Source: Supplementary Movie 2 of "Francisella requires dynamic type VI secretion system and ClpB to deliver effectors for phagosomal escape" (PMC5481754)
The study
The authors use live-cell fluorescence microscopy of Francisella novicida U112 to study its T6SS, a nanomachine that delivers effector proteins, and test which genes matter for its assembly and function.

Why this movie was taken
It compares strains each lacking one or two genes. All carry IglA-sfGFP (green), a tagged T6SS sheath protein, shown merged with phase contrast (grey). Strains, in the listed order: ΔpdpB (pdpB encodes a homologue of the membrane-complex protein TssM), ΔclpB/pdpB (also lacking the unfoldase ClpB), ΔiglF, ΔiglG, ΔiglI and ΔiglJ. The igl genes deleted here had no function predictable from homology. Bacteria lie on an agarose pad at 37 °C. One field is shown at a time: two series per strain, played one after another. The label at bottom left gives series number and strain ("d" = deletion); the clock at bottom right runs 0 to 300 s in each series, presumably restarting each time. One frame every 30 s; field 39 x 26 µm.

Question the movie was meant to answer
How is IglA-sfGFP distributed in each deletion strain, and does this change over 5 min?

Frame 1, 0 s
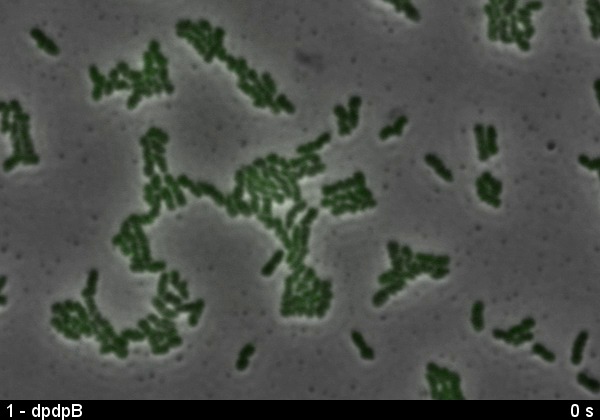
These Francisella novicida cells carry a type VI secretion system, a contractile nanomachine related to phage tails. In T6SSs generally, a membrane complex including TssM anchors a baseplate, on which an inner tube and a surrounding sheath polymerise into the cytoplasm. Sheath contraction drives the tube and its effector-loaded tip out of the cell, and an unfoldase then recycles the spent sheath subunits. In Francisella, IglA and IglB form the sheath, PdpB is the TssM homologue, and ClpB does the recycling; the system helps the bacterium escape the macrophage phagosome. IglA-sfGFP therefore reports where the sheath protein is: free subunits give a diffuse signal, while an assembled or contracted sheath should appear as a bright focus or rod. The deletions ask which components this assembly needs.

In ΔpdpB, the short rods, single or packed in microcolonies, contain IglA-sfGFP spread fairly evenly through their cytoplasm, with no distinct rod or strong focus. The sheath protein is thus made but appears mostly unassembled, as expected if sheaths cannot start without their membrane anchor. A few faint bright specks are too weak to call structures. One time point also cannot exclude brief assemblies, which the following frames, and the ΔclpB/pdpB strain, can help test.

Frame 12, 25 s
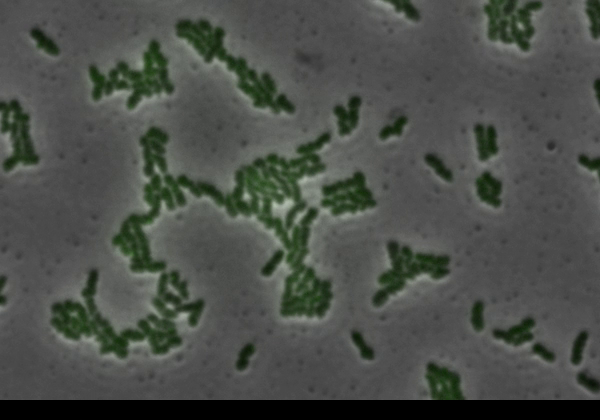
In ΔpdpB, IglA-sfGFP stays dispersed through the cytoplasm for essentially the whole 5-min series. No cell gains a distinct rod or focus at any sampled point through 270 s on the movie's clock, and the final image, which has lost its label and clock, looks the same. The faint specks noted earlier do not develop into anything, so they are probably noise or slight unevenness. The somewhat stronger signal in packed colonies is also stable and diffuse, and out-of-focus light from neighbours could contribute to it.

This persistence supports the idea that, without PdpB, sheath subunits accumulate but have no membrane platform on which to polymerise. Sampling every 30 s could still miss short-lived sheaths, especially because ClpB is present here and could dismantle contracted ones. ΔclpB/pdpB should separate these possibilities: if sheaths do form and contract without PdpB, their remnants should linger as foci. The cells barely grow or move, as expected over so short a time on agarose.

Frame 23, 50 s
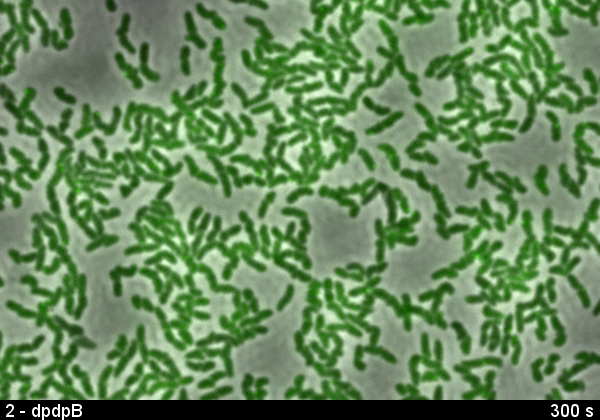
In this second, much denser ΔpdpB field, the sheath protein again stays mostly unassembled. IglA-sfGFP fills the cytoplasm of nearly every cell, and I see no rod extending or focus clearly appearing or disappearing between 30 and 300 s on the movie's clock. With several hundred cells sampled, this strengthens the case that sheath polymerisation depends on PdpB, although assemblies lasting less than 30 s could still be missed.

A few cells, mainly in crowded areas, do carry small bright spots. The clearest one I can follow keeps its position through the series without elongating or dispersing, unlike a sheath cycling through assembly, contraction and ClpB-driven disassembly. Such spots are probably protein aggregates or overlapping cells, but a rare stable sheath-like remnant cannot be excluded. The brighter overall signal need not mean more IglA, since out-of-focus light from crowded neighbours and display scaling could contribute.

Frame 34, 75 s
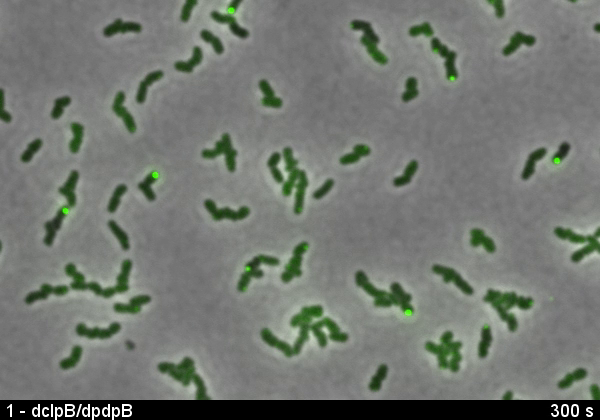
Without both ClpB and PdpB, most cells keep IglA-sfGFP dispersed in the cytoplasm, but about seven hold a bright, compact focus, usually at or near a pole. Each focus is already present at 30 s on the movie's clock and persists to 300 s. None elongates, contracts or dissolves; one smaller focus shifts only slightly. Several of these cells have an unusually dark cytoplasm, suggesting that much of their IglA is trapped in the focus.

Because no focus is seen forming, its origin stays open. ClpB-family unfoldases are also general disaggregases, so these foci are probably inert IglA aggregates that nothing can dissolve, perhaps collected at old poles as in other bacteria. Contracted sheaths, formed rarely without PdpB and never recycled, would look similar. I earlier said this strain should separate those possibilities; lingering foci alone cannot. Still, most cells lack a focus, which argues against frequent, hidden sheath assembly without PdpB.

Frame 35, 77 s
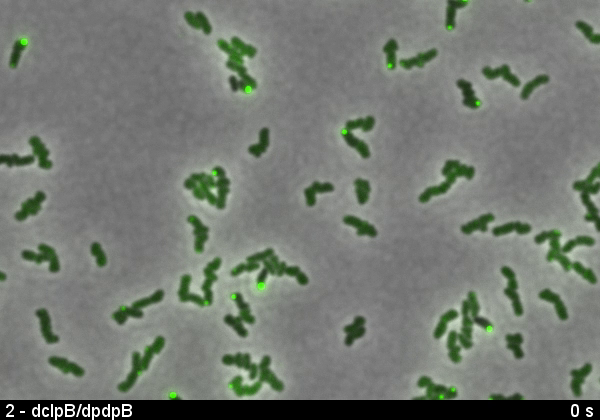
A second group of ΔclpB/pdpB cells, now at the start of its series, repeats the pattern: most keep IglA-sfGFP dispersed, while roughly a dozen or more carry a compact focus, usually one per cell and at or near a pole. These are different bacteria, so the change from the last frame is not foci forming.

The foci range from faint spots in otherwise normal cells to very bright ones in cells whose remaining cytoplasm is almost dark. That range supports the idea that a focus draws in the soluble IglA pool, probably growing as subunits join and are not extracted. None is rod-like. Because ΔpdpB cells with ClpB had few such spots, ClpB probably normally clears or prevents these deposits. In other bacteria, polar aggregates pass to one daughter at division, which could explain why some cells hold a large focus and others none. Contracted sheaths remain possible, since one time point cannot reveal the foci's origin.

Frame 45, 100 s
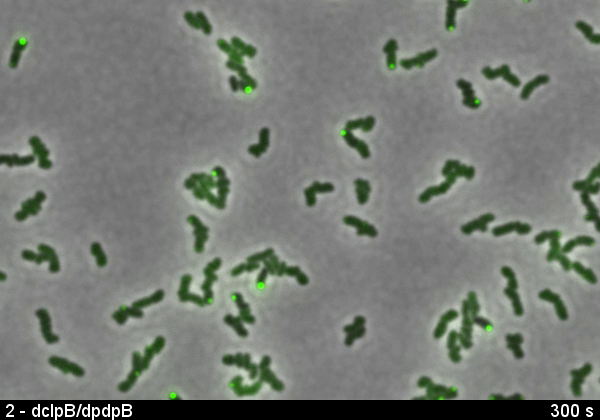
In ΔclpB/pdpB, the IglA-sfGFP deposits are stable over the full 5 min. The bright polar foci present at 0 s on the movie's clock are still there at 300 s, and no cell clearly gains a new one, extends a rod or loses a focus. Some foci shift by about 0.1-0.2 µm within the same cell region, as a compact body loosely confined at a pole might do.

This absence of new foci says more than their persistence. Without ClpB, a sheath that assembled and contracted between 30-s samples should leave a lasting remnant, so hidden sheath cycles are unlikely to be frequent without PdpB. The existing foci therefore probably built up slowly before imaging, as aggregates or rare spent sheaths; their origin remains unresolved. The cytoplasmic signal dims slightly in most cells, including those without foci, which fits photobleaching better than IglA moving into the deposits.

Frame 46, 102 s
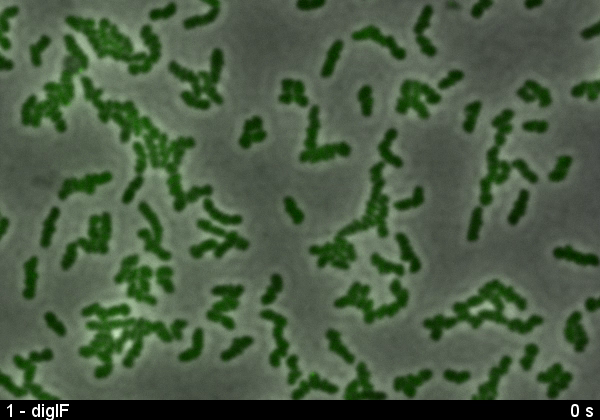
These are new bacteria lacking IglF, with PdpB and ClpB genes intact, so the loss of bright foci since the last frame is a difference between strains, not foci dissolving. In ΔiglF, IglA-sfGFP fills the cytoplasm of nearly every cell, with no rod or strong polar focus, much as in ΔpdpB; one cell in a crowded group has a small spot at its pole. The cells therefore make the sheath protein without IglF but keep it mostly unassembled, at least at this moment. Other work places IglF near the tip, as a protein that the PAAR-like IglG recruits to the spike (proposed; PMC5924787), so its loss may hinder the start of assembly, but diffuse IglA cannot show the step.

The lack of bright deposits also fits ClpB keeping IglA soluble, as inferred above. One pale, low-contrast cell has little diffuse signal and a faint speck beside it; it has probably lysed and lost its soluble IglA, so I would not read the speck as a sheath. Brief or rare assembly in living cells remains possible until the series is followed.

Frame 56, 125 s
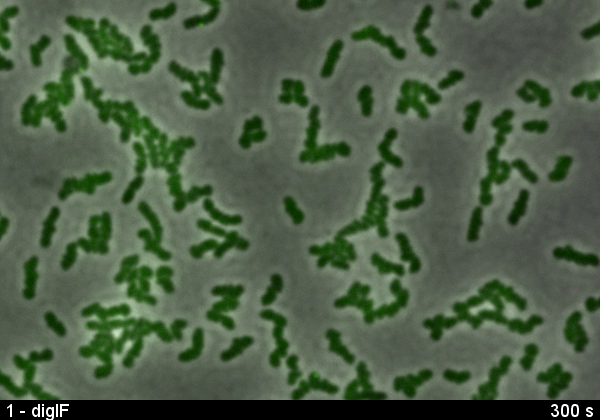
One ΔiglF cell runs through what looks like a complete sheath cycle, so IglF is not absolutely required for it. Its IglA-sfGFP is diffuse at 0 s on the movie's clock. A small focus appears by 30 s where the cell's end meets its neighbour, then lengthens into the cell as a short rod, about 0.65 µm at 90 s. By 120-150 s the rod has condensed into a compact spot whose peak is nearly twice as bright, as expected when a sheath contracts. Meanwhile the cell's cytoplasm loses about 40% of its signal while the neighbour's stays constant, so the rod is drawing on the soluble pool. From 120 to 300 s the spot loses most of its signal and the cytoplasm partly refills, which fits ClpB dismantling the spent sheath.

Wild-type cells in this study also extend a polar sheath over about 100 s and let it fade over a similar time. The contraction step itself falls between samples. A small polar focus in a crowded cell behaves differently: it wanders slightly but lasts from 0 to 300 s, so it is probably an inert deposit. Nearly all other cells stay diffuse, and the speck by the pale cell is unchanged. Nothing like this cycle occurred in ΔpdpB; IglF therefore probably makes assembly frequent rather than possible.

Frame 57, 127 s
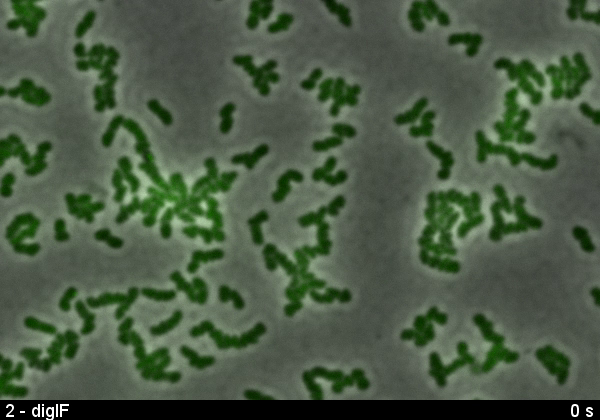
A second, separate group of ΔiglF cells, at the start of its series, again keeps IglA-sfGFP dispersed through the cytoplasm in nearly every cell. Making soluble sheath protein while rarely gathering it therefore holds across two fields.

One cell stands out. In a chain leading into the most crowded colony, it holds a small patch of IglA-sfGFP beside cytoplasm that looks darker than its neighbours'. The patch is slightly longer than wide, like the short rod in the first series that drew on its cell's free IglA, so it may be a sheath that has assembled and used up much of the soluble pool. It is modest, however, and an aggregate is equally possible at a single time point. If it is a sheath in a cell with working ClpB, the patch should shrink and the cytoplasm refill over the next minutes; an inert deposit should stay unchanged. The brighter signal in the packed colony is diffuse and probably includes light from overlapping neighbours.

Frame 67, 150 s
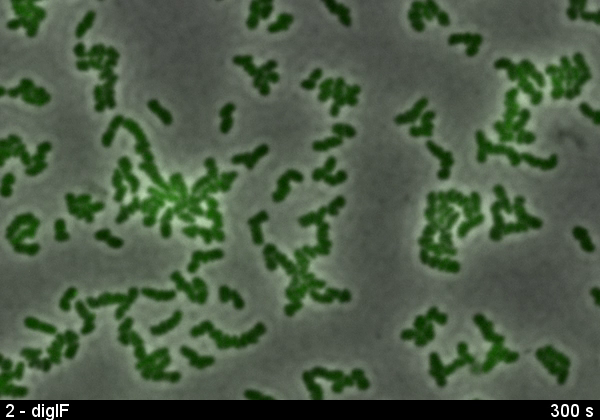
A second ΔiglF cell appears to contract and recycle a sheath. In the chain leading into the crowded colony, the slightly elongated IglA-sfGFP patch of 0 s becomes a compact spot by 30 s on the movie's clock. Its peak nearly doubles while its total signal barely changes, so existing IglA has been packed more tightly, as contraction would do. The spot stays bright to 120 s, is faint by 150-180 s and is no longer distinct from 210 s onward; by 300 s the cell's signal is diffuse and close to that of its neighbours. This fits ClpB returning subunits to the soluble pool. An inert aggregate should have persisted, as the deposits did in ΔclpB/pdpB, so the aggregate reading of this patch now looks unlikely. The shortening falls within one 30-s gap, and this sheath's assembly came before the series, so both are inferred.

Almost all other cells keep IglA dispersed throughout. With the cell that extended a rod in the first series, IglF therefore seems not strictly required for assembly, contraction or recycling, but assembly is rare without it. Whether these rare sheaths deliver effectors cannot be seen here.

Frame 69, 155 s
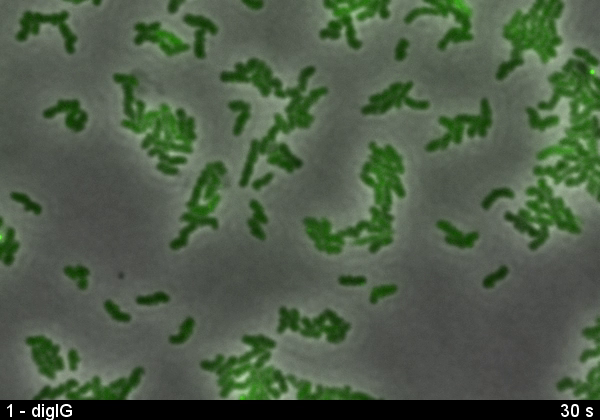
Without IglG, most cells again keep IglA-sfGFP dispersed through the cytoplasm, so they make sheath protein but have little of it assembled. Two very bright, compact foci stand out in crowded groups at the edges of the field. Both are present at 0 s on the movie's clock and remain at 30 s. One lies beside unusually dark cytoplasm, suggesting that the focus has drawn in much of that cell's free IglA. These are new bacteria, so the foci did not form since the ΔiglF frame.

Other work describes IglG as a PAAR-like protein, a type that caps the spike at the tube's tip. If so, its loss could make assembly start rarely rather than block it completely. The foci could be contracted sheaths or aggregates; with ClpB present, a spent sheath should fade within minutes, as the ΔiglF patch did. Neighbouring cells also differ in diffuse signal, probably through uneven IglA levels, with some out-of-focus light in packed colonies.

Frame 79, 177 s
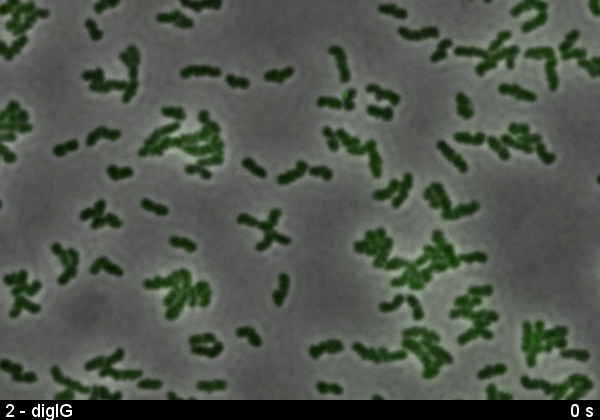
One ΔiglG cell goes through what looks like a sheath cycle, so losing IglG does not completely block assembly. Inside a crowded colony, its IglA-sfGFP is diffuse at 0 s on the movie's clock. A trace gathers by 30 s, a clear spot by 60 s, and the spot is brightest at 90-120 s. It then weakens steadily through 150-240 s and is no longer distinct by 270-300 s. Growth over about a minute followed by minutes of fading fits a sheath that polymerises, contracts and is dismantled, probably by ClpB, much as in the ΔiglF cell. Here the spot stays round throughout, perhaps because the sheath points toward the viewer or stays short, so neither extension nor contraction is shown, and an aggregate that ClpB dissolves is possible.

The focus beside dark cytoplasm behaves differently: it persists to 300 s. It is either an inert deposit or a large spent sheath recycled more slowly. Almost all other cells stay diffuse, so assembly looks rare, as in ΔiglF.

The final image shows new ΔiglG bacteria at 0 s. IglA is again dispersed, except for one small focus in a cell touching its neighbour, whose fate can now be followed.

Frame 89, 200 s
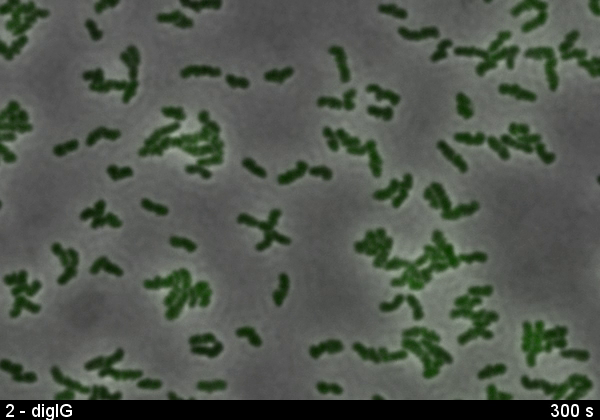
The ΔiglG cell touching its neighbour takes its IglA-sfGFP focus apart, a second case in this strain of assembled sheath protein being cleared. The focus brightens slightly to 60 s on the movie's clock, is dimmer at 90 s, only a trace at 150 s and no longer distinct from about 180-210 s onward. As it fades, the cytoplasm of the cell beneath it refills, rising by about half between 60 and 210 s and then levelling off, so the lost IglA appears to return to the soluble pool. Bleaching cannot explain this, because cytoplasmic IglA in surrounding cells barely dims.

Loss within about two to three minutes matches the earlier ΔiglG and ΔiglF events and is what ClpB recycling of a contracted sheath should look like; a small aggregate dissolved by ClpB is less likely but possible. Assembly began before the series, and no clear rod or shortening is caught, so assembly and contraction are inferred.

No other cell in this field clearly forms a focus. IglG therefore seems to make assembly much more frequent, probably by helping it start, rather than being absolutely required for it.

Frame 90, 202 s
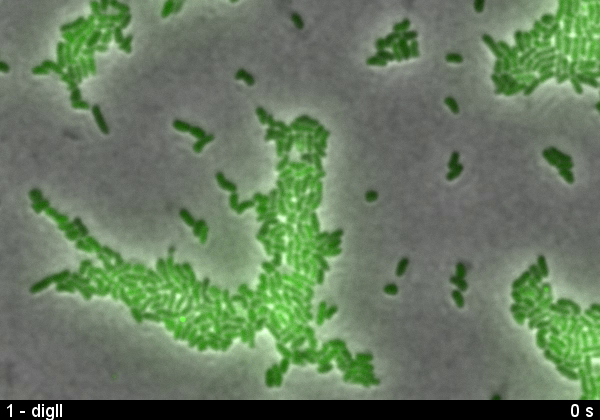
Without IglI, the bacteria still make sheath protein but keep it largely unassembled: IglA-sfGFP fills the cytoplasm of nearly every cell, both in isolated rods and in dense colonies, and no rod-shaped sheath is visible. These are new bacteria, so the difference from the last ΔiglG image is not a response over time. The stronger signal in packed colonies includes out-of-focus light from neighbours, so it need not mean that crowded cells make more IglA.

A small, bright focus lies inside the largest colony, and a weaker one in another colony. Each could be a contracted sheath or an aggregate. ClpB is present, so a spent sheath should fade within minutes, as in ΔiglF and ΔiglG, while an inert deposit should last. IglI probably helps assembly start or proceed efficiently, but diffuse IglA cannot show which step fails. A faint speck outside any cell is not evidence of a sheath.

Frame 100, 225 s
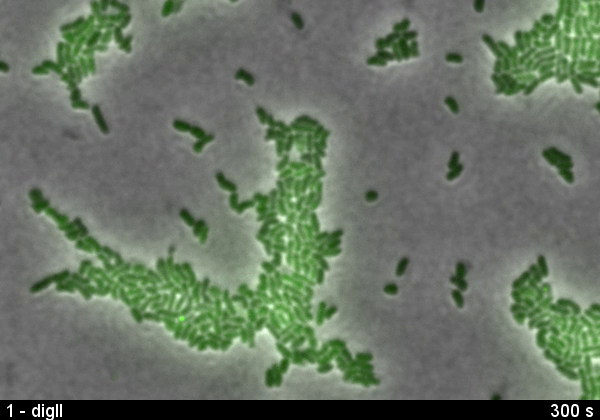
The ΔiglI cells show no sheath cycle in this series: IglA-sfGFP stays dispersed in nearly every cell, and no cell extends a rod or clearly gains or loses a focus through 300 s on the movie's clock. The bright focus in the largest colony stays compact and nearly in place throughout, and the weaker one in the neighbouring colony is still present at the end. By the test set earlier, this fits inert IglA deposits that ClpB cannot readily dissolve better than the clearing sheaths of ΔiglF and ΔiglG. A spent sheath recycled unusually slowly remains possible, as with the lasting ΔiglG focus.

The diffuse signal falls in colonies and isolated cells alike while no new foci appear, so photobleaching, not assembly, best explains it. Loss of IglI therefore probably blocks assembly or makes it very rare. With hundreds of cells sampled, frequent assembly followed by minutes-long recycling is unlikely, but rare or brief events could be missed.

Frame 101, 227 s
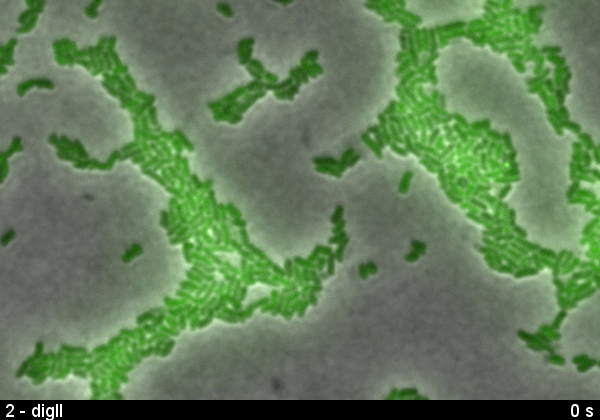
A second group of ΔiglI bacteria, at the start of its series, again makes IglA-sfGFP but leaves nearly all of it dispersed. Cells in the branching colonies and single rods alike have a filled cytoplasm, with no rod-shaped sheath. These are new bacteria that have not yet been bleached, so their brighter signal does not show that cells have made more IglA since the last image.

One cell near the edge of the densest colony holds a compact, bright focus, with a much fainter speck close by. One clear focus among several hundred cells matches the first field, so any gathering of IglA is again rare without IglI. The focus could be an inert deposit or a contracted sheath. ClpB is present, so fading over the next few minutes would favour a spent sheath and weaken my suggestion that loss of IglI may block assembly; persistence would fit the stable deposits in the first series.

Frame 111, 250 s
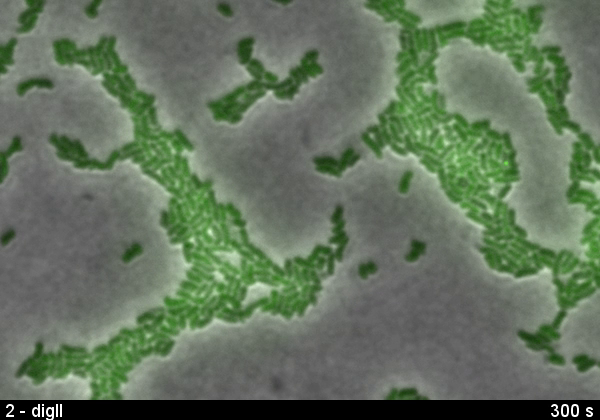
The ΔiglI cells again show no sign of a sheath cycle. The single bright focus near the edge of the densest colony stays compact and in place from 0 to 300 s on the movie's clock, so it meets the persistence test and is more probably an inert IglA deposit than a spent sheath being dismantled by ClpB. No other cell clearly gathers IglA-sfGFP into a focus or rod.

The diffuse signal falls steadily in colonies and lone rods alike, which again fits photobleaching, since no structure grows to account for the lost soluble IglA.

Neither ΔiglI field has therefore shown a focus form or clear, whereas ΔiglF and ΔiglG cells occasionally did so. That supports a more severe assembly defect without IglI, perhaps because it is needed for the platform or for polymerisation to begin. The contrast rests on only a few events, however, so very rare assembly in ΔiglI cannot be excluded.

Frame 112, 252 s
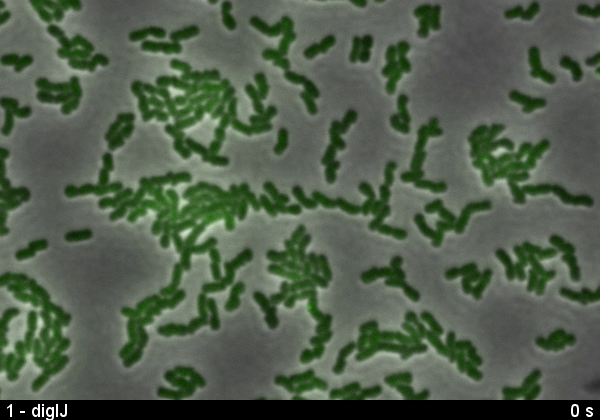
Without IglJ, the bacteria again make sheath protein but leave nearly all of it unassembled: IglA-sfGFP fills the cytoplasm of single rods, chains and small colonies, with no clear rod-shaped sheath. These are new cells at the start of their series, so their dimmer signal and the absence of the bright ΔiglI focus are not changes over time. The more open packing probably contributes to the lower brightness, since less out-of-focus light comes from neighbours.

One place stands out. Where a chain leaves the small colony beside the central one, a cell holds a small, distinct focus of IglA at its edge. Some cells of the central colony are brighter overall, but diffusely so, which points to uneven IglA levels or overlap rather than assembly. The focus could be a sheath, a contracted remnant or an aggregate. With ClpB present, fading over the next minutes would suggest that rare assembly survives, as in ΔiglF and ΔiglG; persistence would place ΔiglJ with ΔiglI. IglJ probably supports assembly, but diffuse IglA cannot show at which step.

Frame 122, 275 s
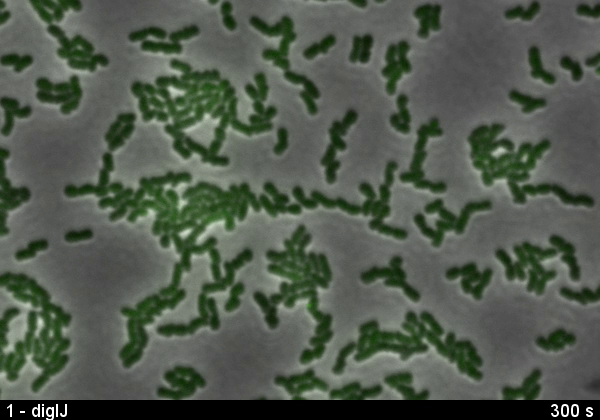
The ΔiglJ cells show no clear sheath cycle in this series. The focus where a chain leaves the small colony shifts only slightly and is still present at 300 s on the movie's clock. It dims by about a third, but so does the diffuse signal everywhere, so relative to its surroundings it is unchanged. By the test set earlier, this fits an inert IglA deposit better than a sheath remnant being dismantled by ClpB, and tentatively places ΔiglJ nearer ΔiglI than ΔiglF and ΔiglG. A spent sheath recycled unusually slowly remains possible.

The brighter cells of the central colony also keep their pattern, and elsewhere the sheath protein stays dispersed, with no cell clearly gaining a rod or strong focus. Signal falls in colonies and lone rods alike, as expected from photobleaching. A very faint spot in one chain cell comes and goes between samples, too weak to call a structure. Loss of IglJ therefore leaves sheath subunits plentiful but essentially unassembled over these five minutes; rare or brief assembly could be missed.

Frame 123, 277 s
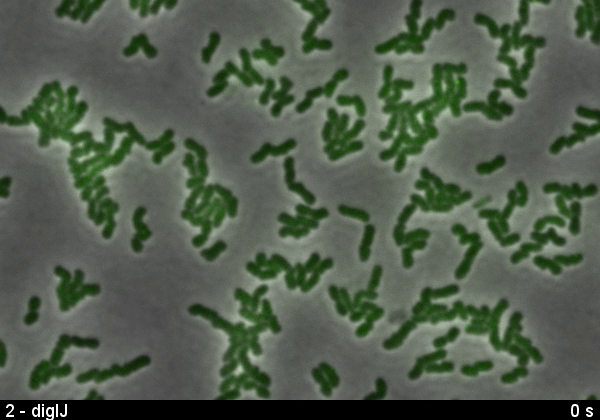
The second ΔiglJ group, at the start of its series, again makes sheath protein but keeps it almost entirely soluble. IglA-sfGFP fills single rods, chains and colonies, with no rod-shaped sheath and no strong focus. These are new, unbleached bacteria, so their brighter cytoplasm is not a response over time. One cell in a larger colony carries a small but distinct spot near its end; it is weak beside the sheath spots of ΔiglF, and could be a deposit or a sheath remnant. A few other slightly brighter patches in packed cells cannot be separated from uneven IglA or overlapping neighbours. One pale cell has lost most of its phase contrast and is probably lysed, though it retains some fluorescence.

The small spot now offers the same test as before: with ClpB present, fading over the next minutes would favour a spent sheath, while persistence would match the stable focus of the first ΔiglJ field.

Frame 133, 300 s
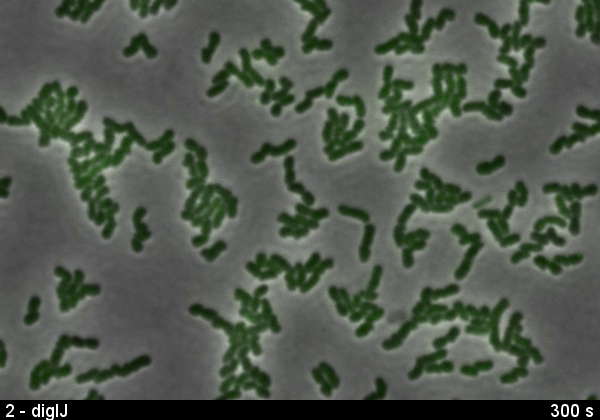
The ΔiglJ cells show no convincing sheath cycle in this second series. IglA-sfGFP stays dispersed in single rods, chains and colonies, and no cell extends a rod or gains a strong focus between 0 and 300 s on the movie's clock. The small spot in the larger colony persists throughout. It hops about 0.3 µm around the end of its cell between samples and keeps its brightness relative to the bleaching cytoplasm, so it is probably a small, mobile, inert IglA deposit; a slowly recycled sheath remnant is less likely with ClpB present.

Two other cells show fainter changes. One gains a weak polar spot by 60 s that then stays; another has a weak spot at its edge from about 90 to 180 s that is gone by 240 s. Both could be short sheaths, but a small body drifting in and out of focus would look the same.

The diffuse signal falls in crowded and lone cells alike, as photobleaching would produce. IglJ, like IglI, is therefore probably needed for efficient assembly, whereas ΔiglF and ΔiglG cells gave clearer, though rare, cycles. Very rare or brief sheaths in ΔiglJ remain possible, and the step that fails is not visible here.

